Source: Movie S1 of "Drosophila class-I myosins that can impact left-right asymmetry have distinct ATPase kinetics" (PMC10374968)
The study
The authors purify two full-length Drosophila myosin-I motors, myosin-1C (myo1C) and myosin-1D (myo1D), both linked to left-right asymmetry in fly tissues, and compare their ATPase kinetics and motor activity in vitro.

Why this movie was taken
It is a cell-free vesicle motility assay. Actin filaments (green, Alexa-488/biotin phalloidin) are fixed to a neutravidin-coated coverslip. Small lipid vesicles of about 50 nm, containing 4% PI(4,5)P2 and a rhodamine lipid (magenta), were preincubated with myosin, which binds them through its tail, then added with 2 mM MgATP and calmodulin. Left panel: 10 nM myo1C with 5 µM vesicle mixture. Right panel: 10 nM myo1D with 5 µM vesicle mixture. Fluorescence microscopy; the methods give 1 frame per second for 5 min. The printed clock runs 00:00 to 05:00, presumably min:s; the file has 181 frames, so its spacing may differ from acquisition. Scale bars 2 µm.

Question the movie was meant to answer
How do the vesicles in each panel behave relative to the actin filaments over time?

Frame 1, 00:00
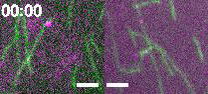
This is a minimal rebuilt transport system: actin tracks, a membrane cargo and one kind of motor per panel. Each class-I myosin has a single head that binds actin and hydrolyses ATP, a calmodulin-binding lever arm that swings to produce the stroke, and a tail that grips PI(4,5)P2 in the vesicle membrane. Known myosin-Is step toward the barbed end, but one head spends part of every cycle detached, so sustained travel needs several motors sharing a vesicle. At 2 mM ATP, nucleotide should not be limiting. The test is whether myo1C or myo1D vesicles dock, detach or travel along filaments pinned to the glass.

At the start, the immobilised actin forms a sparse network of crossing and bent filaments in both panels. With myo1C, one bright rhodamine spot sits on the upper part of a slanting filament, so a vesicle, or a small cluster, is probably already docked; a short stretch of actin, about 0.6 µm, continues past it. With myo1D, rhodamine is mostly a diffuse haze, but one faint spot lies on the thin filament above the crossing and another on the short bright segment, so dim vesicles may be docked there too. One frame cannot show motion or filament polarity, so whether any of them is arriving, walking or stuck remains open.

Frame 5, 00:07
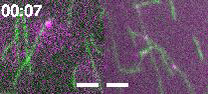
Myo1D appears to be carrying a vesicle along actin. A faint rhodamine spot follows a dim filament toward the branched crossing, covering about 1.5 µm in 7 s, or roughly 0.2 µm/s. Its ordered, one-way advance fits motor stepping better than diffusion, probably with several myosins sharing the load so that one holds on while others detach. If myo1D is barbed-end directed, like other known myosin-Is, that end of the filament lies toward the crossing. By 00:07 a second spot has appeared on the long filament beyond the crossing, likely newly docked from solution.

The docked myo1C vesicle has not moved measurably. It may be held by slowly detaching motors or be stuck to the glass; a plain lack of track is less likely, because actin continues a little beyond it, though the filament bends there. Hazy rhodamine patches nearby come and go between frames, as expected for unbound vesicles diffusing past.

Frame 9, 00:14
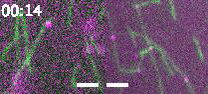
Myo1D is now moving several vesicles at once, which makes motor-driven transport much more convincing. The vesicle on the long filament advances away from the crossing in small increments, covering about 1.6 µm in 7 s (roughly 0.2 µm/s). The earlier traveller reaches the crossing a little more slowly. A vesicle that appears on the far-left filament at 00:10 moves up it, away from the bend, and a fainter spot probably follows the thin filament down from the short bright segment. Flow or stage drift would carry all cargo the same way; instead each vesicle keeps one direction along its own track. Filaments landing on the glass with random polarity would produce this if each vesicle heads for its own barbed end. Teams of myo1D probably keep each vesicle attached.

The docked myo1C vesicle remains in place. Another spot appears at 00:10 and is gone by 00:12, showing only a brief visit near the surface, with no travel along actin. One stationary vesicle cannot show whether myo1C lacks transport activity.

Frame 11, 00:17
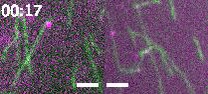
Myo1D transport now shows its limits as well as its travel. The vesicle on the long filament is gone by 00:15, although actin continues past its last position, so its run probably ended when all engaged heads let go at once. That is expected when a small team of non-processive motors shares a 50 nm vesicle, though bleaching or a move out of focus could look the same.

The vesicle at the crossing seems to continue onto the short bright segment, about 0.4 µm by 00:17. Motors spread around the membrane could catch a second filament there, or the track may simply be continuous. The far-left vesicle pauses, then advances about 0.3 µm in 2 s. The faint spot that came down the thin filament now holds still near the bend, perhaps stalled at a filament junction or end.

The docked myo1C vesicle still does not move. The hazy rhodamine patches near the paired filaments vanish within a second, fitting vesicles diffusing past without sustained capture.

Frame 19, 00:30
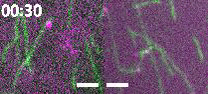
Myo1D is sustaining one long run and has restarted traffic on a filament it used earlier. The far-left vesicle climbs about 2.2 µm in 13 s, close to 0.17 µm/s with only modest speed changes, so enough heads probably share the load to keep it attached. It travels beyond the clearly visible actin but roughly in line with it, suggesting a dim track there.

By 00:24 a vesicle appears far along the long filament, within about 0.2 µm of where the earlier one vanished some 9 s before. It could be that same vesicle, briefly loosened or out of focus, or a new arrival. It moves about 1.1 µm away from the crossing by 00:29, reaching the field edge. It follows the earlier traveller's direction at similar speed, as expected if fixed filament polarity steers the motors.

The vesicles at the bend and on the short bright segment stay put, so myo1D cargo can also stall, perhaps at filament ends, junctions or the glass.

The docked myo1C vesicle remains immobile after 30 s, while diffuse rhodamine patches elsewhere come and go without following actin.

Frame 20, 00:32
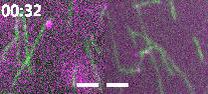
Myo1D keeps its long-running cargo moving: the far-left vesicle advances about another 0.3 µm in 2 s, close to its earlier pace of 0.15–0.17 µm/s. The motors therefore stay engaged even where the actin is barely visible, which strengthens the idea of a dim track there. The myo1D vesicles at the bend and on the short bright segment remain parked, and no new traveller appears on the long filament.

With myo1C, the change is in the unbound pool. The rhodamine patch between the filaments disappears, and a broader haze, about 2 µm across, appears near the lower filament. If this is the same material, it moved roughly 2.5 µm in 2 s, far faster than the myo1D runs but easy for a 50 nm vesicle by free diffusion. Its blur probably means out-of-focus vesicles or a cluster near the surface, without evident capture by actin. The docked myo1C vesicle still holds its place.

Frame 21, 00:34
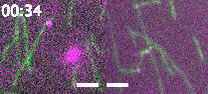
Myo1C still shows no transport. What changes is the unbound membrane: the haze near the lower filament gives way to a brighter, more compact rhodamine patch about 1.5 µm away, in the gap between filaments. If it is the same material, it has probably drifted closer to focus. It follows no visible actin, and its heading differs from the previous step, so diffusion explains it better than stepping motors.

I earlier treated this as motion a 50 nm vesicle could easily make, but a free one would typically diffuse several µm in 2 s. Its brightness and lingering better suit a larger liposome or an aggregate. The docked myo1C vesicle remains immobile.

With myo1D, the long-running vesicle is now only a faint signal at the upper field edge, perhaps 0.4 µm further on, consistent with its earlier pace but too noisy to measure well. The vesicles at the bend and on the short bright segment stay parked, so their stalls outlast ordinary pauses between steps.

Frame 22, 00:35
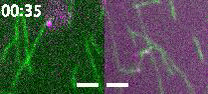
The unbound membrane near the myo1C filaments leaves the imaged layer without visible capture. The bright rhodamine patch in the gap between filaments is gone within a second, with no bright spot left on nearby actin, so it most likely diffused out of focus. That abrupt exit weakens my earlier case for a lingering large liposome: the successive patches may have been different vesicles or clusters passing close to the glass. Rhodamine background drops several-fold across the panel in the same step, with block-like edges, while the actin and the docked vesicle keep their brightness. That is probably display scaling or video compression, so it does not show depletion of vesicles, but dim vesicles would now be harder to see in this panel.

The docked myo1C vesicle stays at its place on the slanting filament, bright and unmoved while free material comes and goes around it, so it is firmly held, though whether by myo1C or by the glass is still unknown.

The myo1D vesicles at the bend and on the short segment remain parked, and no new run is evident in this one second.

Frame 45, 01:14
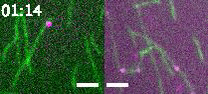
Myo1D runs two cargos in convoy. One vesicle passing the crossing and another on the side branch, both present by 00:49, go down the long filament, each covering about 5 µm at roughly 0.2 µm/s and repeating earlier traffic. The trailing one halts on the long filament at about 01:10.

The bend shows something new: travel in both directions. A bright vesicle appears on it at 00:37 and moves out to the corner by 00:42. From 00:49 to 00:53 it runs back about 0.9 µm toward the inner end, near 0.18 µm/s, then goes out again by 01:03. The inward and outward paths lie about 0.25 µm apart, so the bend probably holds two filaments of opposite polarity and the vesicle switches between them, rather than the motor reversing.

Both long-parked vesicles become mobile. The one on the short segment leaves at 00:52 and reaches the bend's inner end by 00:57. The dim one at that end fades by 00:48 as a faint vesicle emerges at the corner and climbs the far-left track at about 0.2 µm/s, probably the same cargo. Stalls here are reversible.

The docked myo1C vesicle stays fixed, and nearby haze still passes without travelling along actin.

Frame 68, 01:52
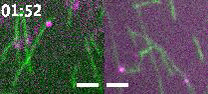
Myo1D runs are punctuated by long pauses and by another return trip. The trailing convoy vesicle holds on the long filament until 01:45, after a halt of about 35 s, then by 01:52 sits about 1.4 µm further along in the same direction, again near 0.2 µm/s. Its motors stayed competent; a filament junction, a tight obstacle or a brief glass contact probably held it.

At the bend, the bright vesicle runs back from the corner to the inner end between 01:17 and 01:24, about 1 µm, on the same side of the bundle as its earlier return. It is about 60% brighter on arrival, and the dimmer vesicle parked there is gone, so the two may have joined, or the dim one may have left. It goes out again along the other side by 01:38 and stops at the corner. A second cycle over the same offset paths strengthens the idea of two antiparallel filaments.

Other vesicles climb the far-left filament, about 1.9 µm between 01:20 and 01:27, and run along the upper filament toward the junction from 01:20 to 01:25, repeating no stall.

The docked myo1C vesicle remains fixed, and late haze near the paired filaments shows no travel. Its continued immobility, without any restart, contrasts with the reversible myo1D stalls.

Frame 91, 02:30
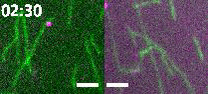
Myo1D completes its longest run yet. The vesicle that had nearly stopped at the bend restarts, turns onto the far-left filament and climbs about 6 µm to the field edge in 38 s. It averages roughly 0.16 µm/s, starting near 0.19 and later nearer 0.12–0.16. It repeats the earlier direction and follows a dim, gently curving track, so bound heads probably overlap enough to keep it tethered. The restart confirms that its pause was reversible. The convoy vesicle also moves on at about 0.17 µm/s and reaches the field edge by about 02:00, fitting release from an obstacle rather than motor failure. A faint rhodamine spot arrives at the inner end of the bend at 02:13 and stays, probably a new docking.

With myo1C, one spot visits the top of the paired filaments at 01:59 and is gone by 02:05. A large, irregular patch, probably clustered or out-of-focus vesicles, is present at 02:17 and absent by 02:24. Neither shows directed travel, and the docked vesicle remains fixed.

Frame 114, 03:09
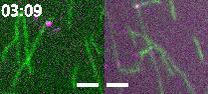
Myo1D now sends cargo toward the crossing from the far side, opposite to all traffic seen there so far. From 02:52 to 03:02 a vesicle runs about 2.4 µm inward at roughly 0.25 µm/s and reaches the crossing. It follows the short branch that lies beside the long filament, about 0.3 µm from the outward track, so the two are probably neighbours of opposite polarity. That supports filament polarity, not flow, as the guide. A fainter vesicle probably also climbs the filament hanging below the crossing, about 2.9 µm between 03:00 and 03:10.

The vesicle waiting at the bend's inner end since 02:13 barely moves until 03:00, then rounds the corner onto the far-left filament by 03:09. This is another reversible hold, followed by normal speed.

Capture does not always lead to a long run. Two vesicles on the far-left track, at about 02:35 and 02:57, each climb some 0.7 µm in 3 s and vanish, probably detaching, though defocus is possible. Another appears at the upper filament junction by 03:09, with its direction unknown.

The docked myo1C vesicle stays fixed, while haze between the filaments and later around it passes without directed travel.

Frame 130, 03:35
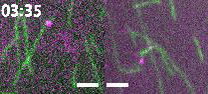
Myo1D now drives cargo along two separate tracks. The vesicle that rounded the bend climbs the far-left filament for about 4.7 µm in 21 s without a clear pause, a steady 0.2 µm/s or slightly more. Once free of its hold it moved normally, supporting the idea of a reversible obstruction.

The vesicle at the upper junction is gone soon after 03:10, apparently without travelling, and another is there by 03:22. This one runs down the thin filament toward the crossing at about 0.3 µm/s and slows to roughly 0.2 µm/s by 03:35. The faster stretch may mean less drag from lagging heads. A spot on the isolated filament at 03:27 is gone by 03:30, a brief contact without travel. At 03:32 a bright vesicle lands at the lower end of the short segment and is already moving toward the bend by 03:35, about 0.7 µm on.

The docked myo1C vesicle stays fixed. The sudden panel-wide rhodamine grain is probably display or compression, although the denser patch may be unbound vesicles.

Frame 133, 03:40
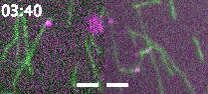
Myo1D carries two vesicles through the centre of the network by different routes. The one below the short segment runs onto the bend, covering about 0.9 µm by 03:38, at 0.2-0.3 µm/s, then holds at the bend's inner end. Earlier vesicles waited near that same place before moving on, so something local, perhaps a filament end or junction, probably makes motors pause while they regrip the next track. The vesicle coming down the thin filament turns at the crossing onto the short segment by 03:37 and stops there, as the first traveller of the movie did; the convoy vesicles went straight on. A crossing therefore offers a choice of track, which motors on different sides of the vesicle could settle.

Another myo1D vesicle appears along the far-left track at 03:37 and is about 1.2 µm further up by 03:40. Its direction matches earlier traffic, but the largest step approaches 0.5 µm/s, so loose tethering, brief diffusion or a swap between vesicles may contribute.

In the myo1C panel, a broad rhodamine mass enters from the field edge and shifts almost 2 µm between the last two views, reaching the top of the right-hand filaments. That abrupt shift suits a diffusing cluster or large liposome better than motor stepping; whether actin captures it is unknown. The docked myo1C vesicle remains fixed.

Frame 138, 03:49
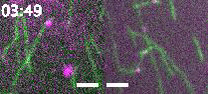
Myo1D sends successive cargos through the same handoff point. The vesicle waiting at the bend's inner end is still there at 03:42 but gone by 03:44, with none visible further along the track, so it probably detached. A second vesicle, just below the short segment at 03:42, then covers about 1.1 µm in 5 s (roughly 0.2 µm/s) and stops where the first had waited. That repeated pause strengthens the idea of a local obstacle, perhaps a filament end or junction where motors must regrip. The far-left vesicle is gone by 03:42, so its run was brief. By 03:47 two more vesicles are seen, one on the upper filament and a faint one moving toward the crossing at roughly 0.2 µm/s, as earlier traffic did.

In the myo1C panel, the mass by the right-hand filaments resolves into two spots, both gone by 03:44, so actin did not hold it. A bright spot appears beside the lower filament at 03:49; capture is untested. The docked vesicle remains fixed.

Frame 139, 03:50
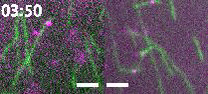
Myo1D gets its cargo moving again after only a brief halt. The vesicle that had reached the bend's inner end is now about 0.35 µm along the bend toward the far-left track, at roughly 0.2-0.35 µm/s given the rounded clock. That favours a short regrip over lasting arrest: not every vesicle waits long at this point, so any obstacle there is probably passable once another head binds the next stretch of actin. The vesicle that had paused on the short segment also leaves, now near its lower end and heading for the bend, so that stall too was reversible. The upper-filament vesicle shifts about 0.2-0.3 µm toward the junction, a step small enough to need confirmation. The faint one on the thin filament moves about 0.3 µm nearer the crossing.

Myo1C does not hold the bright spot beside the lower filament, which settles the capture question. It is gone, and a blurrier patch lies about 1.6 µm away near the right-hand filaments, either the same material diffusing out of focus or a different cluster. A new compact spot appears between the paired filaments and the docked vesicle's filament, not clearly on actin. The docked vesicle is still fixed.

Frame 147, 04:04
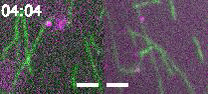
Myo1D now moves three cargos in sequence along connected tracks. The vesicle that had restarted at the bend rounds the corner and climbs the far-left filament, covering about 2.4 µm in 12 s (0.2 µm/s), then is gone by 04:04, probably detached. The next vesicle, just below the short segment at 03:52, reaches the bend's inner end by about 03:57 and waits there through 04:04. Another halt at that point strengthens the idea of a local obstacle or filament end where motors must regrip.

The upper-filament vesicle confirms its tentative step: it runs to the junction, slows to about 0.1 µm/s while turning, then descends the thin filament toward the crossing, reaching roughly 0.25 µm/s. Slowing probably reflects heads trading one filament for the next. The faint spot near the crossing at 03:52 cannot be followed.

Myo1C still shows no transport: a large rhodamine mass at the field edge lasts only around 03:57, and a new patch at 04:04 lies about 1 µm from the docked vesicle, which stays fixed.

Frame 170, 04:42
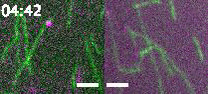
Myo1D carries two cargos to the end of long runs at a similar pace, on different tracks. The vesicle on the thin filament passes the crossing without an evident pause and takes the long filament, covering about 4.9 µm in 25 s (roughly 0.2 µm/s), so a junction need not stall a motor team. It slows to about 0.13 µm/s before 04:29 and is gone by 04:35 although actin continues, so its last engaged heads probably let go.

The vesicle waiting at the bend's inner end also restarts. It rounds the corner by 04:17, then climbs the far-left track at a steady 0.2 µm/s, dimming until only a faint spot remains near its upper end at 04:42. That hold was reversible too. No new bright vesicle has docked, so traffic has thinned for now.

Myo1C's docked vesicle is still fixed. The patch beside it is gone by 04:10 without joining actin, and later patches likewise pass without directed travel.

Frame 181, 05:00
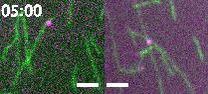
Myo1D is still driving fresh transport as the recording ends, so the thinning of traffic I noted was only a lull. A vesicle at the upper junction by 04:45 runs down the thin filament for about 3.4 µm in 15 s, a nearly even 0.2 µm/s without a clear pause, and is close to the crossing at 05:00. Another on the far-left track climbs about 1.3 µm to the field edge at roughly 0.15 µm/s. Both repeat earlier directions, as fixed actin polarity steering ATP-fuelled motor teams would predict. From 04:52 to 04:58 a further vesicle moves about 1 µm along the side branch, then is lost. A faint spot near the bend's inner end, where others waited, may be a new docking.

Myo1C shows no transport along actin: a bright cluster at the field edge at 04:57 is gone by 05:00, and the docked vesicle has moved less than about 0.1 µm in five minutes, although roughly 0.6 µm of actin lies ahead of it. Lack of track is therefore an unlikely reason if that stretch is usable, but myo1C anchored or stalled on actin cannot be separated from sticking to glass.

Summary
Myosin tails grip PI(4,5)P2 in a vesicle while heads bind immobilised actin and hydrolyse ATP. Because each head spends part of its cycle detached, sustained travel probably needs a team. Myo1D vesicles began moving within 7 s and were still moving at 05:00, mostly at 0.15–0.25 µm/s, with a few faster stretches. The far-left, thin and long filaments each carried traffic one way. Travel the other way ran on slightly offset paths: out and back along the bend about 0.25 µm apart (00:37–01:38), and inward on a short branch beside the long filament (02:52–03:02). Both fit neighbouring filaments of opposite polarity. Cargo turned or went straight at the crossing, paused and restarted: one vesicle that halted at the bend by 01:39–01:52 then climbed about 6 µm by 02:30. Other runs ended where actin continued (00:15, 04:30), probably when the last engaged heads let go, though bleaching or defocus could look similar. One myo1C vesicle or cluster stayed on one filament, about 0.6 µm short of its visible end, from 00:00 to 05:00. Other myo1C-panel rhodamine (00:32, 03:49) came and went without directed travel along actin, suggesting diffusing vesicles or clusters.

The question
Myo1D vesicles dock on actin, travel along it for micrometres, pause, restart, change track and sometimes disappear mid-track. The series at 00:07–00:14, 00:49–01:14, 01:52–02:30 and 04:45–05:00 show this clearly. The myo1C panel shows no transport: its one lasting vesicle moves less than about 0.1 µm, and others appear briefly or drift past. The movie therefore answers the question clearly for myo1D but only partly for myo1C. One attached vesicle in one small field cannot separate an anchored or stalled motor from an inactive one or from adhesion to glass. Display changes dim this panel's rhodamine from 00:35 to 03:33, so faint or very short myo1C runs could be missed. Neither filament polarity nor motor number per vesicle is visible.

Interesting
1. Several myo1D vesicles waited at the bend's inner end (00:10–00:45, 02:13–03:00, 03:57–04:07), and one shuttled along the bend twice. A junction of antiparallel filaments would explain both, with motors regripping or switching track. I am fairly confident of the pauses and offset paths, less of the cause. Myosin-Va liposomes also turn, go straight or stop at actin crossings, explained there by a tug-of-war between motors on the two filaments (PMC5461480). Super-resolution actin imaging and crossings of known polarity would test it.

2. Myo1D speeds cluster near 0.2 µm/s while run lengths vary. Motor number may set attachment time more than speed. This is tentative, since some runs left the field. Counting labelled myo1D per vesicle while varying its density would test it.

3. The myo1C vesicle holds still for five minutes with actin ahead. Drosophila myo1C on PI(4,5)P2 bilayers can glide actin at about 10 nm/s (PMC10646037). Even that slow pace, in different conditions, would cover the remaining 0.6 µm in about a minute, so slow walking alone is a poor explanation; anchoring, a motor stalled at the filament's bend, or glass adhesion fit better. Immobility is certain, the cause unknown. Controls without myosin or actin, polarity-marked filaments, and optical-trap pulling at varied ATP would distinguish these.

